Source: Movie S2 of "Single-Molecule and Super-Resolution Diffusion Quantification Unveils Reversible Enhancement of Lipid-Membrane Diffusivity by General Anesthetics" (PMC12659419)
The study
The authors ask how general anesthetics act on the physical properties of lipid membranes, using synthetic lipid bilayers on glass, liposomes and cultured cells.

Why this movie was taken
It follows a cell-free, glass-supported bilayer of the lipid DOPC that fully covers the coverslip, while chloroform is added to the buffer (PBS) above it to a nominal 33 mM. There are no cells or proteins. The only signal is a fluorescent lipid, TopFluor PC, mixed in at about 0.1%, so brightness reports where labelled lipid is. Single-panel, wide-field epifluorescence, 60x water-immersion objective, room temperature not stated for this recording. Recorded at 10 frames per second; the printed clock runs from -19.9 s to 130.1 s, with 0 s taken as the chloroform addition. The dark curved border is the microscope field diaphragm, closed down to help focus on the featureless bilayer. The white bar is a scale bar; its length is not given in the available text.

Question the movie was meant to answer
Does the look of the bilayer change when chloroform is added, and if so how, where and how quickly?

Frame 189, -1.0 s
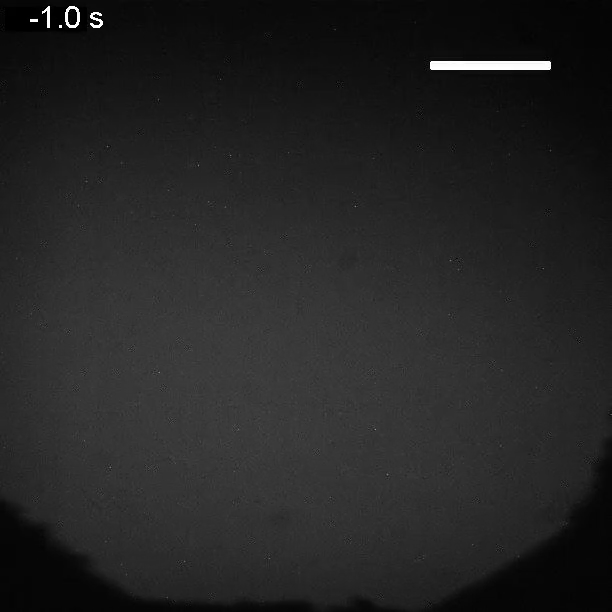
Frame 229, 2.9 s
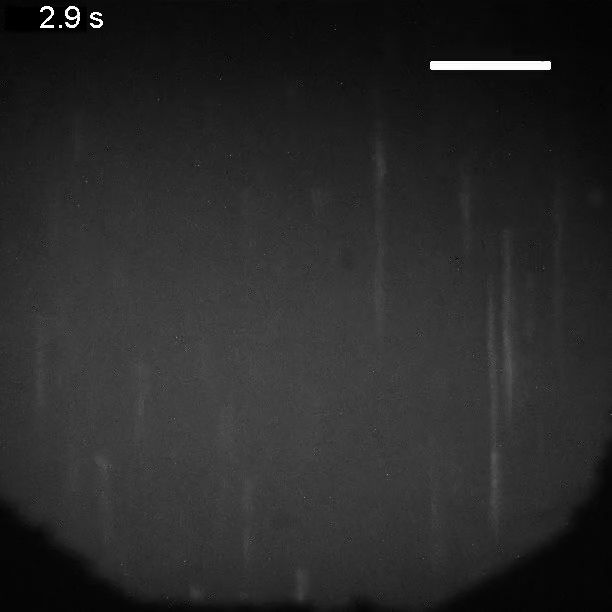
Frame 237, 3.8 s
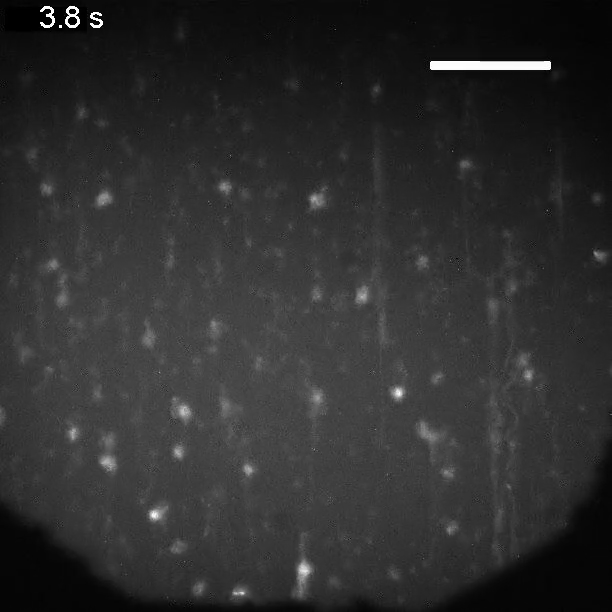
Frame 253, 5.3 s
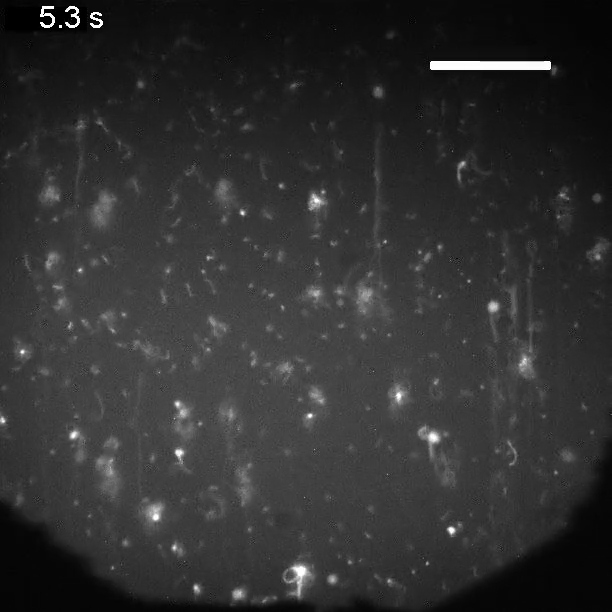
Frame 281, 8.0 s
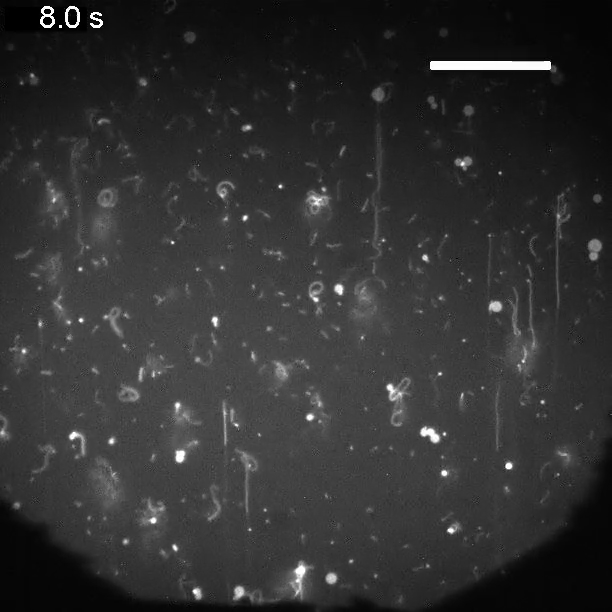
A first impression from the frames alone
The adhered sheet brightens almost uniformly before any visible budding, while it is losing lipid to protrusions. Seen: per the notes' measurements, sheet signal rises from about 1.7 s, before the first protrusions at 2.3 s, by roughly a quarter, nearly evenly across the field, with no sign of a travelling front. Established: expanding a bilayer laterally should dilute the dye per unit area, so a fixed-brightness dye should dim. Inference: the probe reports chloroform entering the membrane through a change in quantum yield, orientation or distance from the glass, or unresolved tubules already cover the sheet. If optical, the rise could serve as a built-in clock of chloroform uptake ahead of the mechanical response and would bias any measurement of area from intensity.

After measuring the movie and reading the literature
Confined membrane brightens just before it sprouts tubes
In one recording, a fluorescent lipid film that already covers the whole glass got about 30% brighter nearly everywhere at once after chloroform was added, starting about half a second before any tubes could be seen; the cause is untested, and in the only other recording, film patches free to spread got dimmer.

What cannot be tested comes first: there is one recording of a fully covered sheet, no buffer-only addition and no photophysical test of this dye. The only other movie came out against a general effect of chloroform on the dye.

The first reader saw the flat sheet brighten before it budded. That is correct for this sheet. Against the bleaching trend it is flat until 1.1-1.4 s, up 1.6% at 1.7 s, 4.4% at 2.0 s, 27% at 5 s and about 31% at 10 s. Of 69 featureless patches, 33 have risen beyond 3 sd at 1.7 s, 67 at 2.0 s and all 69 at 2.3 s; none do so in ten control frames. The first protrusions are visible at 2.3 s. Until then the rise is nearly the same at and away from later structure sites.

The rise scales with local excitation, so room light or haze is unlikely, and focus had recovered by 0.5 s. A change in lamp or gain is not excluded: bleaching is 14% faster after the rise, then slower than before. Sparse hidden protrusions would have been detected, but dense ones, about two per square micrometre or more, would not, and texture at 4-8 px is slightly above its control range, though it was drifting up before the rise. Later the rise is less even, 23-26% in the centre and 30-40% at the edge.

Light from the whole aperture also rises, by about 45%. Rearranging a fixed number of equally bright labels cannot do that, and lipid moving at about 4 um2/s cannot cross the field in two seconds. So, by inference, each label gives more light or the recording changed.

In Movie S1, with the same dye and dose on islands free to spread, brightness falls while area grows about 19%, and the authors' bleach-corrected trace falls about 20% (Fig. S7B). The proposed clock of chloroform uptake is therefore not supported. Lifting the bilayer from the glass would add only about 7-16% for most dye orientations. I lean weakly to a response of a sheet without a free edge, such as dye reorientation with some lift-off. But the two samples also differ in preparation, so confinement is a guess.

The paper shows the frames (Fig. 3D, S8) without mentioning or plotting the brightening, and reads intensity loss elsewhere as dilution. Ten searches found no report of it. The practical point: sheet brightness went opposite ways in two samples given the same drug, so it needs buffer and dye controls before being read as area.

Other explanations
1) General quantum-yield rise of TopFluor PC with chloroform, about 10%. For: timing, uniformity. Against: same dye and dose dims in S1; Texas Red-DHPE emission unchanged at 0-33 mM (Fig. S1), but another dye.
2) Excitation, gain or display change coinciding with the addition, about 20%. For: proportional to illumination, near-uniform, persistent, one recording, no buffer-only control; sheet bleaching is faster after it (0.203 %/s at 12-60 s vs 0.178 before), where +31% excitation predicts about 0.23. Against: the rate then falls to 0.145 at 60-130 s; 2-s ramp timed with extrusion; black level unchanged. Not excluded.
3) Dense unresolved buds or tubules, about 20% as main contributor. For: the sheet does extrude; slight texture excess at 4-8 px. Injecting the 2.0-s gain as blurred spots shows that about 0.01 per px or sparser (roughly 0.2 per um2) would clearly be seen, but about 0.1 per px (2 per um2) or denser would not. Against: conserved label cannot give +45% total without extra light per label.
4) Labelled lipid or haze arriving with the buffer, about 10%. Against: diffusion-limited rates (inference), persistence, no lasting rise in S1 gaps.
5) Focus, bleaching or stage artefact, <5%: edge width at baseline during onset; bleaching has the wrong sign.

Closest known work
Nearest opened: PMC12659419 (source). Same: dye, dose, dimming of free-edged islands, extrusion from the full sheet. Left as new: the full sheet brightens by about 30%, from about 0.5 s before visible extrusion, in one recording.
PMC6477617 (opened, passages only): alcohols on supported vesicles in real time, cites alcohol-induced area expansion; no such brightening in the passages read.
Found by search, not opened: PMC9986866 and PMC11427787 (self-quenching of dyes in supported bilayers; here the dye is 0.1% and islands dim), PMC6100051 (Laurdan orientation and fluorescence; different dye), PMC9733850 (compression delaminates stacked bilayers; different system). The ibuprofen work cited by the source was not found in the open set.

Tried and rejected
Rejected: additive haze or room light; focus; sparse hidden protrusions, by distance to later structures, correlation and an injection test; a travelling front slower than the sampling resolves; glass-proximity optics alone. Not rejected: illumination or gain change, as the bleach-rate test is indecisive and leans partly towards it; dense sub-resolution buds. Unusable: diaphragm-edge profile of the added light (too noisy) and late edge widths (spoiled by bright structures).

